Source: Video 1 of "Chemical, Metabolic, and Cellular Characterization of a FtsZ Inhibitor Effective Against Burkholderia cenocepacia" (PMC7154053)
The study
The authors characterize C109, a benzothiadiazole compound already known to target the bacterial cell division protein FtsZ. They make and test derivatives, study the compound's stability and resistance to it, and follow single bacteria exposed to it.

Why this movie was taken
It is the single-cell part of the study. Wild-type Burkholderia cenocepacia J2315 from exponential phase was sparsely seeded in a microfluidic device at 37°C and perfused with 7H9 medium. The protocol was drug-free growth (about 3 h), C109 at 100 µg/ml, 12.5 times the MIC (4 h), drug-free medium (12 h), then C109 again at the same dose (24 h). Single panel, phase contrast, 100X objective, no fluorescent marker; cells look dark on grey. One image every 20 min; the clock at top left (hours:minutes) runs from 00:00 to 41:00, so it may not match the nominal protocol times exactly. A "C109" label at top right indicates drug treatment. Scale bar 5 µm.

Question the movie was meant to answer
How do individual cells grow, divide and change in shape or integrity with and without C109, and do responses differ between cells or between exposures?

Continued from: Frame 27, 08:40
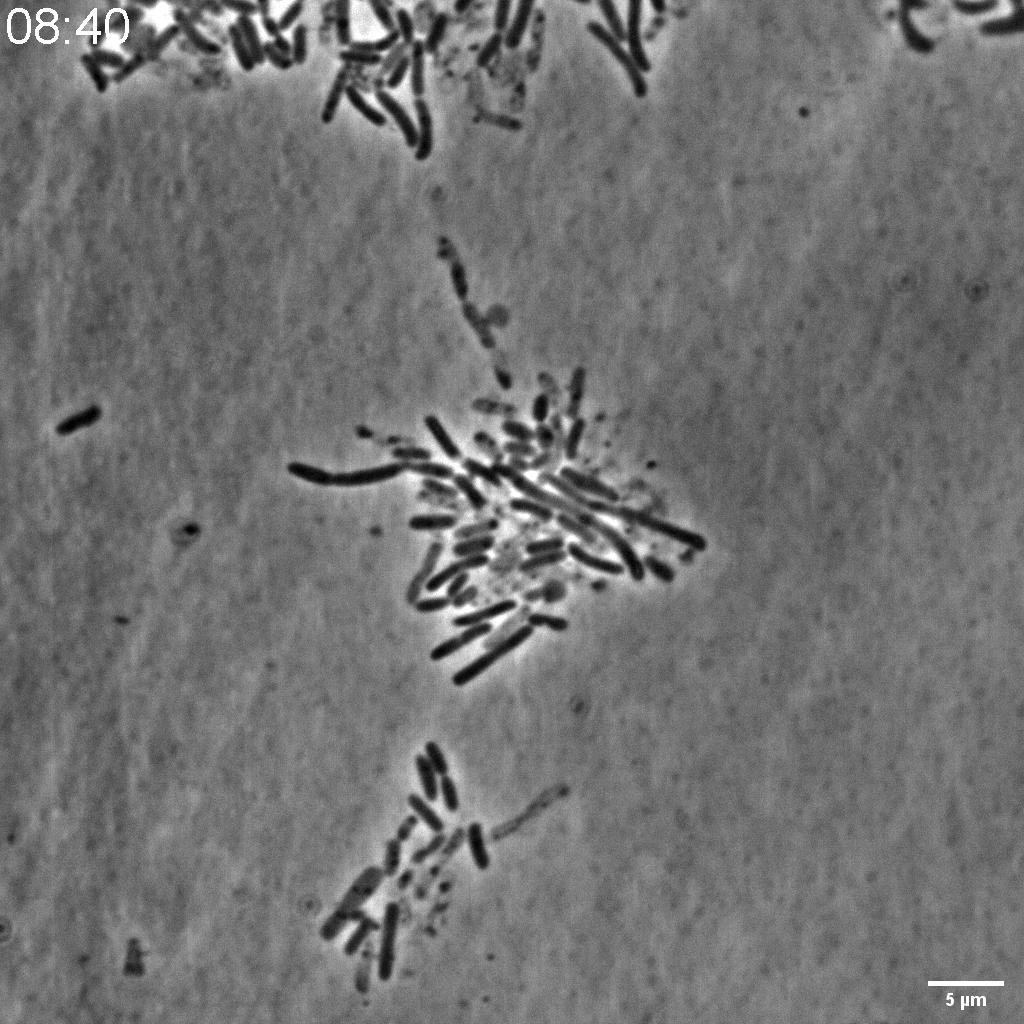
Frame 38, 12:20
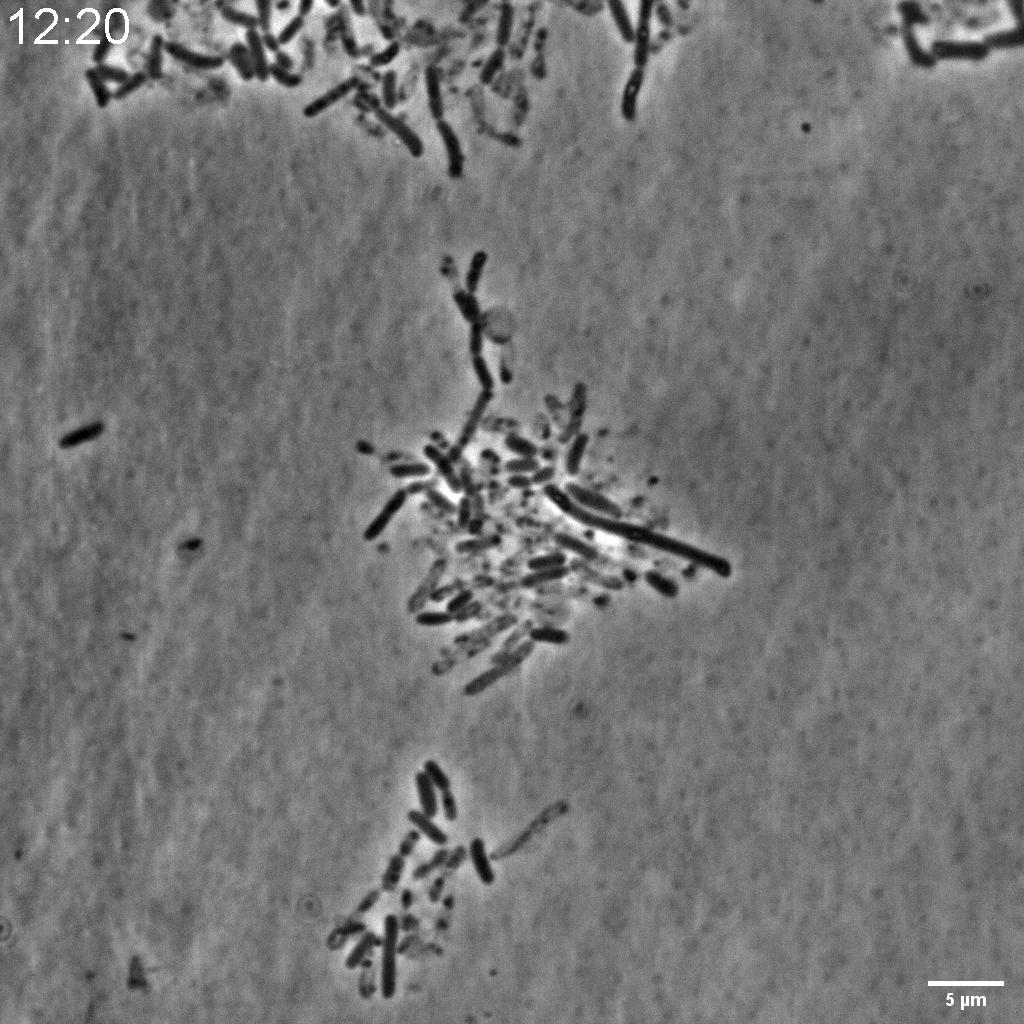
A few lineages regain growth and septation, while most remaining cells stay arrested or lyse. The left-flank filament lengthens from about 7.5 to roughly 15 µm by 10:00, at least as fast as drug-free growth. By 09:40 its outer third has already split into two short segments, and by 10:40 it swings inward as a kinked chain. These new septa settle the earlier doubt: division has resumed, so FtsZ is probably working again. But after 11:00 the chain stops lengthening, seems to shorten slightly, and some segments pale, suggesting lost turgor or delayed envelope damage without any drug label.

Beside the chain's base, a short rod constricts by 10:20, and by 12:20 one of its daughters has lengthened and divided again. This small group couples growth to division much more normally than the filament does.

The outer-flank filament, now about 13 µm, shows no clear septum. The isolated rod still does not grow. Two round bodies in the packed clone swell and then disappear, and the one beside the emptied chain also enlarges, fitting wall-deficient cells or membrane blebs. The longest lower rod shows a pale gap from 09:40 to 10:20 that closes by 10:40, so the gap was not a finished septum but probably retracted cytoplasm. That rod empties by 11:40, after others nearby, so killing outlasts treatment by hours.

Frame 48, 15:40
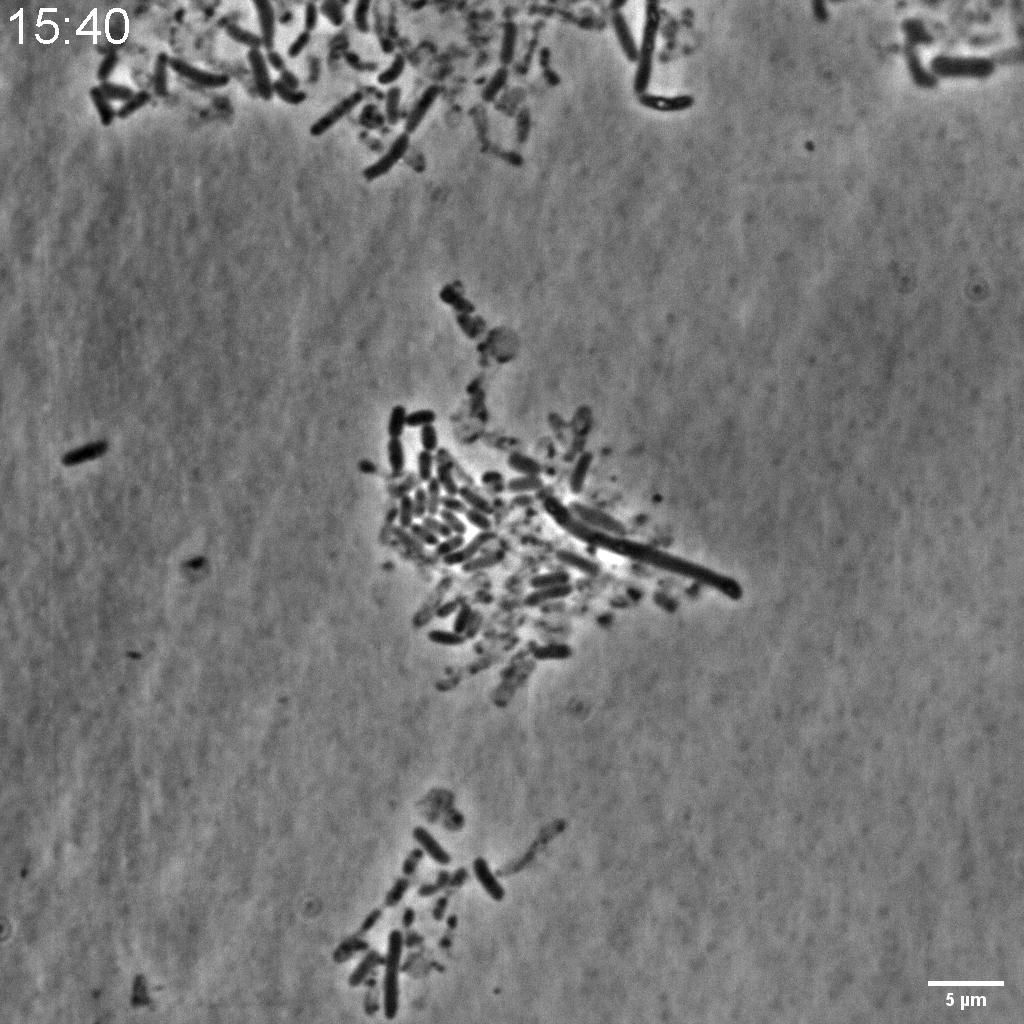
One lineage is now regrowing properly, coupling growth to division again while damaged cells around it still lyse. The small dividing group beside the packed clone's left flank reaches about ten short rods by 14:00 and roughly doubles by 15:40. That is near the drug-free pace, and because the steps follow from resident rods that were already dividing, the increase is growth rather than arrival by flow. Most cells are only about 1.5–2 µm long, so FtsZ-driven septation is probably working well. Whether they escaped damage, repaired it or carry resistance cannot be told here.

Resumed septation did not save the long kinked chain. Its free arm pales by 13:20, and the rest collapses into fragments between 13:20 and 14:00, some rounding into pale bodies. Delayed envelope damage, rather than a division block alone, probably killed it. In the sparse clone, one parallel rod pales by 13:20 and its darker partner empties after 14:40, but the long rod at its lower end lengthens slowly from about 5.4 to 5.9 µm without a clear septum. The outer-flank filament grows only to about 14 µm, also without one, and the isolated rod remains arrested.

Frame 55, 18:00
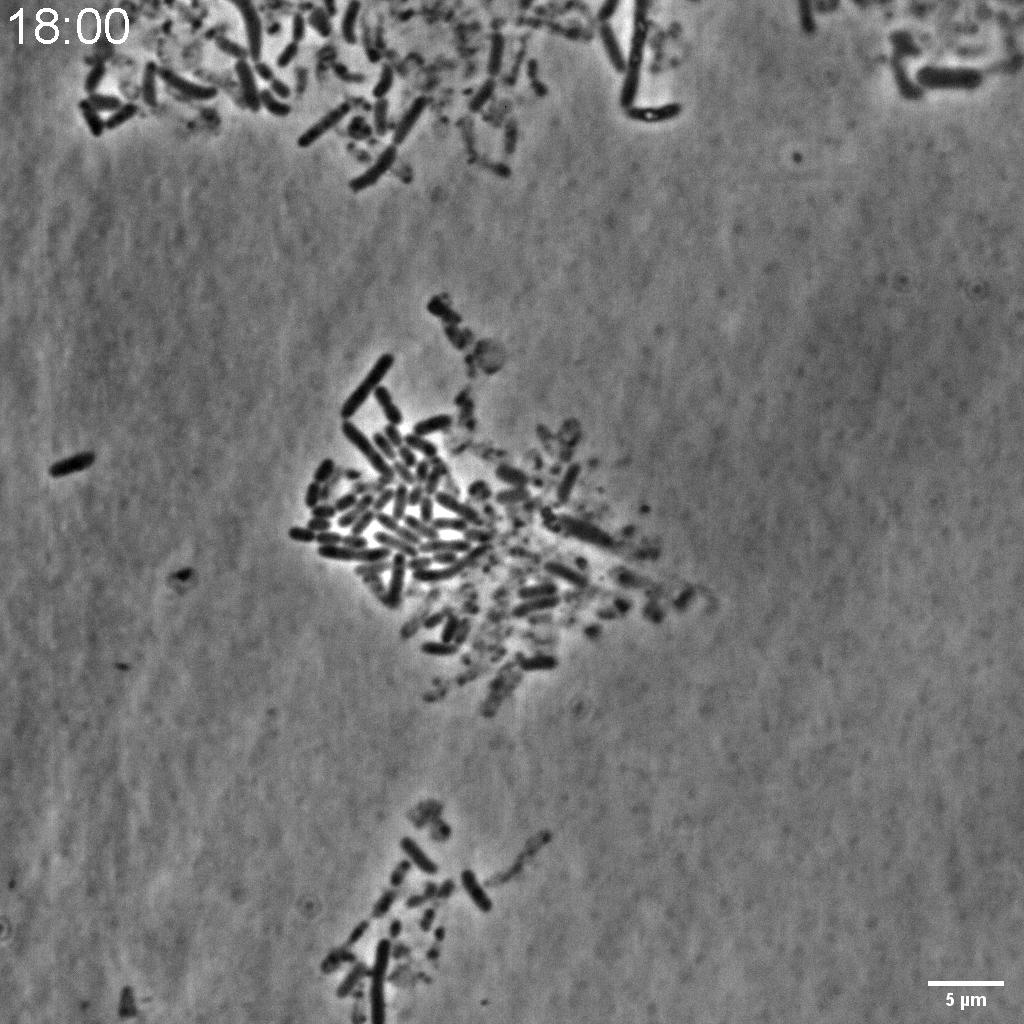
The recovering lineage keeps expanding while the division-blocked filament beside it fails. At the packed clone's left flank, the dense rods roughly double again to about 50, fanning outward and pushing past inert debris. Most are still about 1.5–3 µm, so elongation and FtsZ-driven septation remain broadly coupled. The rough count implies a doubling time nearer two hours, somewhat slower than before the drug, though crowding makes this uncertain. One rod at the upper edge lengthens to nearly 5 µm without a clear constriction, so division timing still varies between sisters or a shallow septum is hidden.

The outer-flank filament stays dense until 17:00 but is gone by 17:20, leaving a faint curved outline at its former tip. That fits abrupt lysis better than detachment, more than ten hours after the C109 label disappeared. Growth without septation thus bought survival, not recovery. The sparse clone's long lower rod is on the same path: it lengthens and bends beyond the field edge by 17:00 with no clear septum. The isolated rod and the sparse clone's short dense rods neither grow nor empty, so intact cells still include a non-growing group whose viability is unknown.

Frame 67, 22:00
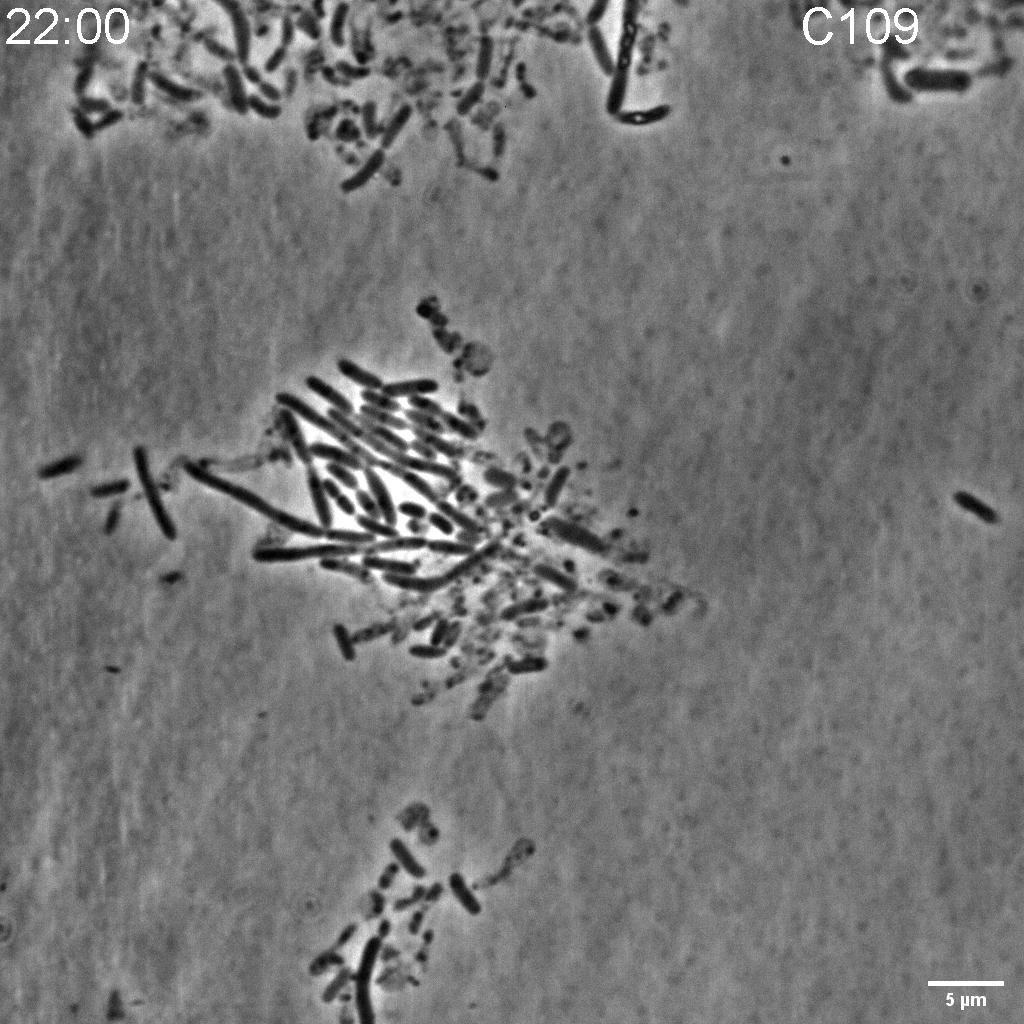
The recovered lineage meets C109 again while growing, and within at most about two hours of labelled exposure elongation outpaces division and some members lyse. Before the label appears, its rods spread and lengthen, and the long upper-edge rod shows a septum by 19:20, so the constriction suspected earlier was probably hidden or came late.

The label is on by 20:00. By 22:00 many rods are longer, some 4–6 µm, with one filament or chain along the left edge reaching about 10 µm. This fits impaired FtsZ-dependent septation with continuing wall synthesis, although some lengthening preceded the label. The left side rearranges abruptly between 20:20 and 20:40, so missing cells are not all deaths, and a curved rod now lies detached beside it. A dense chain at 20:40 is already a row of pale shells by 21:00, and a thick lower-edge rod disappears by 22:00.

A single rod carried in beyond the opposite flank by 18:40 gives a simpler case. It grows from about 2.8 to 4.1 µm by 20:00, stops near 4.3 µm at 20:20, and then loses a small end segment that pales at 21:20, leaving about 3.1 µm. Growth thus stops within about 40 minutes of labelled drug.

These losses argue against uniform, fully protective resistance in the lineage. Faster lysis than in the first exposure might reflect rapid growth or residual damage. The original isolated rod neither grows nor empties, consistent with dormancy or death without lysis.

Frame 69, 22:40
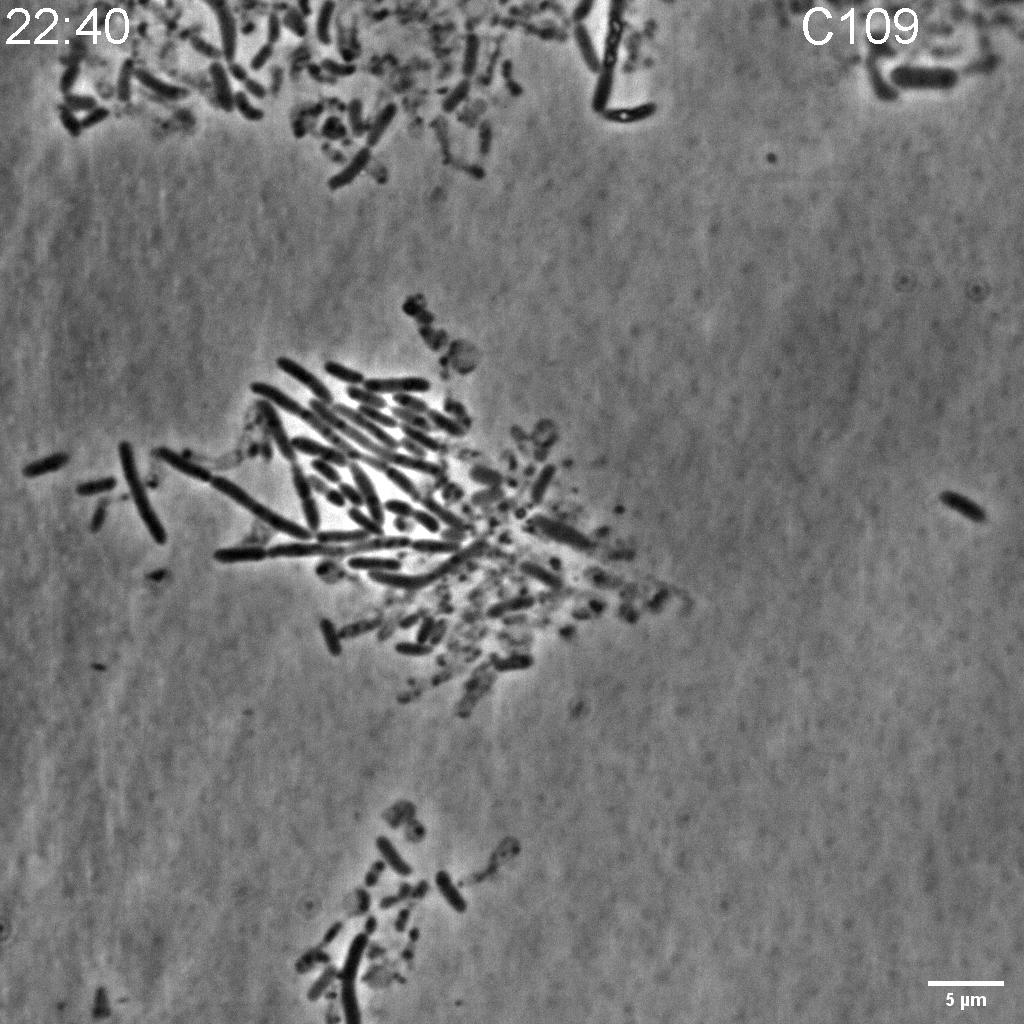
The recovering lineage keeps growing under C109, and some cells still form or deepen septa, so division again looks delayed rather than fully blocked. The long left-edge filament extends from about 10.5 to 11.8 µm and gains a clear constriction a third of the way from its outer tip. The chain below it pushes outward, and a waist now marks off its thick 3 µm end segment. Separation is not evident, and these septa may have started before C109 arrived.

The detached curved rod lengthens from about 6.5 to 7.2 µm without a clear septum. Like the filament, it gains only about 10% in 40 minutes, well below the drug-free pace, so the drug probably slows growth as well as septation.

One short lower-edge rod pales by 22:20 and leaves a rounded, granular body by 22:40, consistent with a failing wall, while the dense rod beside it survives. With little other new lysis, the earlier losses have not become a clone-wide collapse. The original isolated rod and the sparse clone do not visibly change.

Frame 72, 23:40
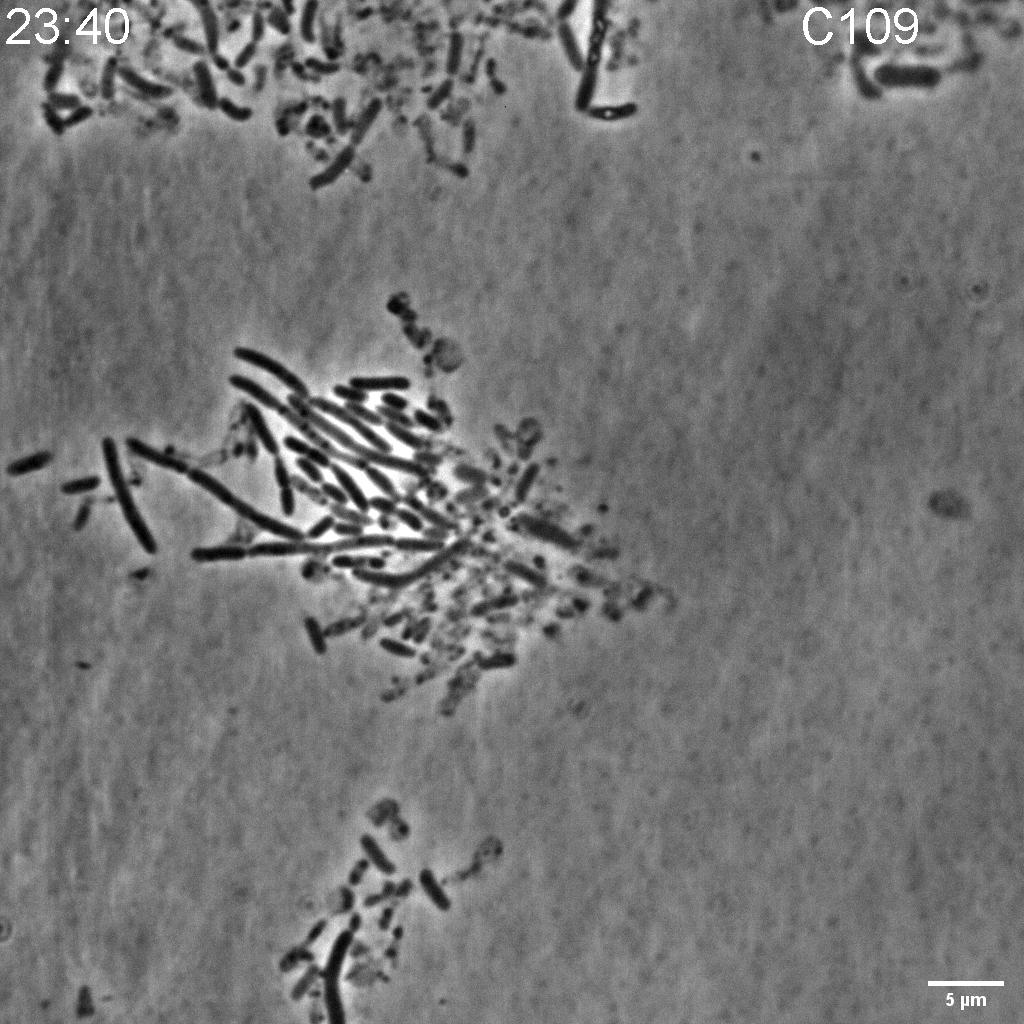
The most telling change is in the single rod that flowed in beyond the packed clone's outer flank before this exposure. It keeps a normal width of nearly 1 µm until 22:40, thickens to about 1.1 µm by 23:00, and by 23:20 is a dense body about 2.2 µm long and 1.5 µm wide. By 23:40 it is a pale rounded remnant. A rod tipping on end would not become wider than itself, so the wall probably lost its rod shape before the membrane ruptured. This cell was growing without drug until the label appeared, so the second exposure is the likeliest trigger. The original isolated rod, on the other side of the clone, stays dense and near 3.3 µm, so whether it is dormant or dead is still open.

The recovered lineage elongates slowly under C109. The left-edge filament grows from about 11.8 to 13.5 µm with its septum unresolved, and the detached curved rod from about 7.2 to 8.2 µm without a clear one. A lower-edge rod gains a pale central gap, which could be a progressing septum or cytoplasm drawn back from the middle of the cell. A few interior rods pale, and one short upper-edge cell disappears by 23:20, through lysis or detachment. The sparse clone's short dense rods look unchanged.

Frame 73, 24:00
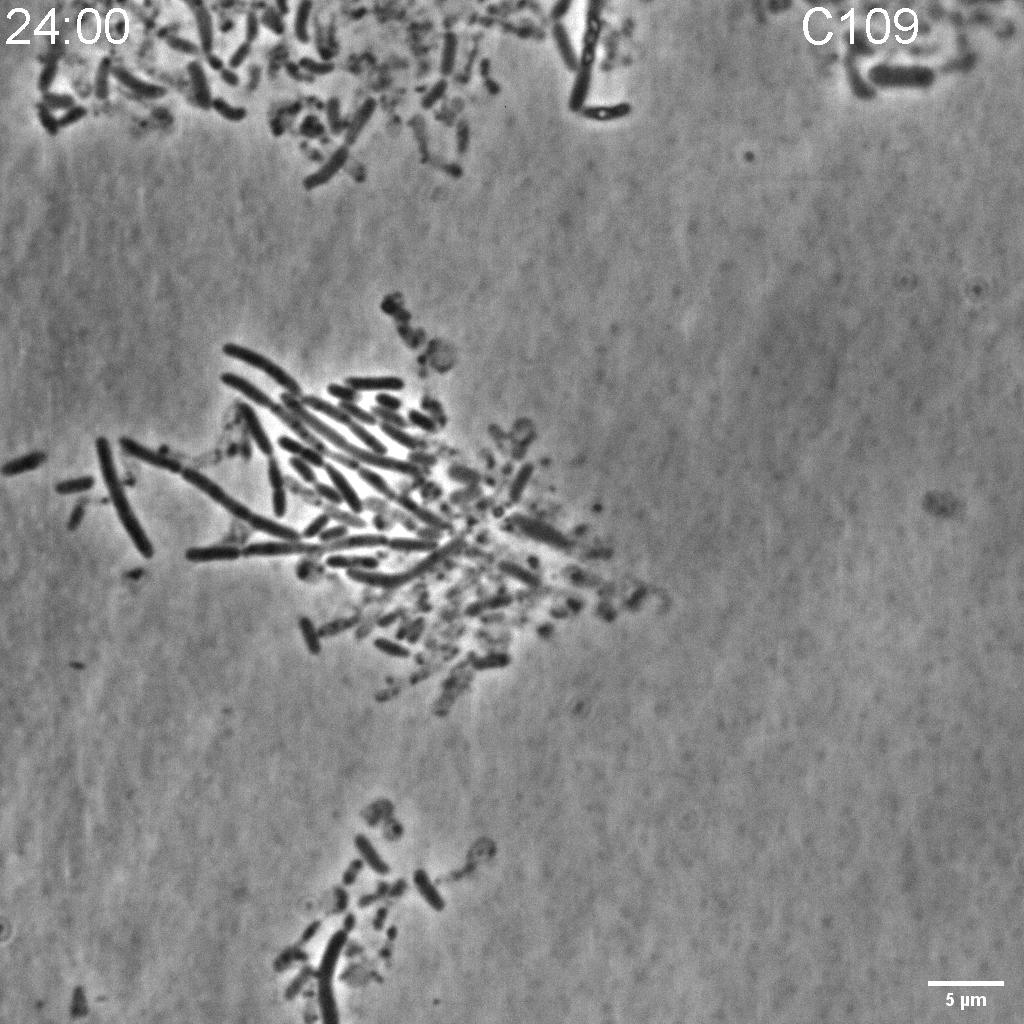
The recovering lineage keeps losing cells from its crowded interior while its outer rods grow only slightly. Two or so short rods that were dense at 23:40 are pale shells by 24:00, though neighbours touching them stay dark. Since these siblings share drug and medium almost equally, their differing fates probably reflect differences in cell-cycle stage or wall damage rather than exposure alone.

The detached curved rod lengthens from about 8.2 to 8.5 µm without a clear septum, and the uppermost rod extends outward by a similar fraction. The left-edge filament hardly lengthens beyond 13.5 µm. Its outer constriction and the waist behind the lower chain's end segment persist, but neither pair visibly separates. Slow elongation with lingering constrictions fits partial FtsZ inhibition, though 20 minutes is too short to call them stalled.

The original isolated rod stays dense, the sparse clone's short rods do not change, and the rounded remnant beyond the outer flank stays pale.

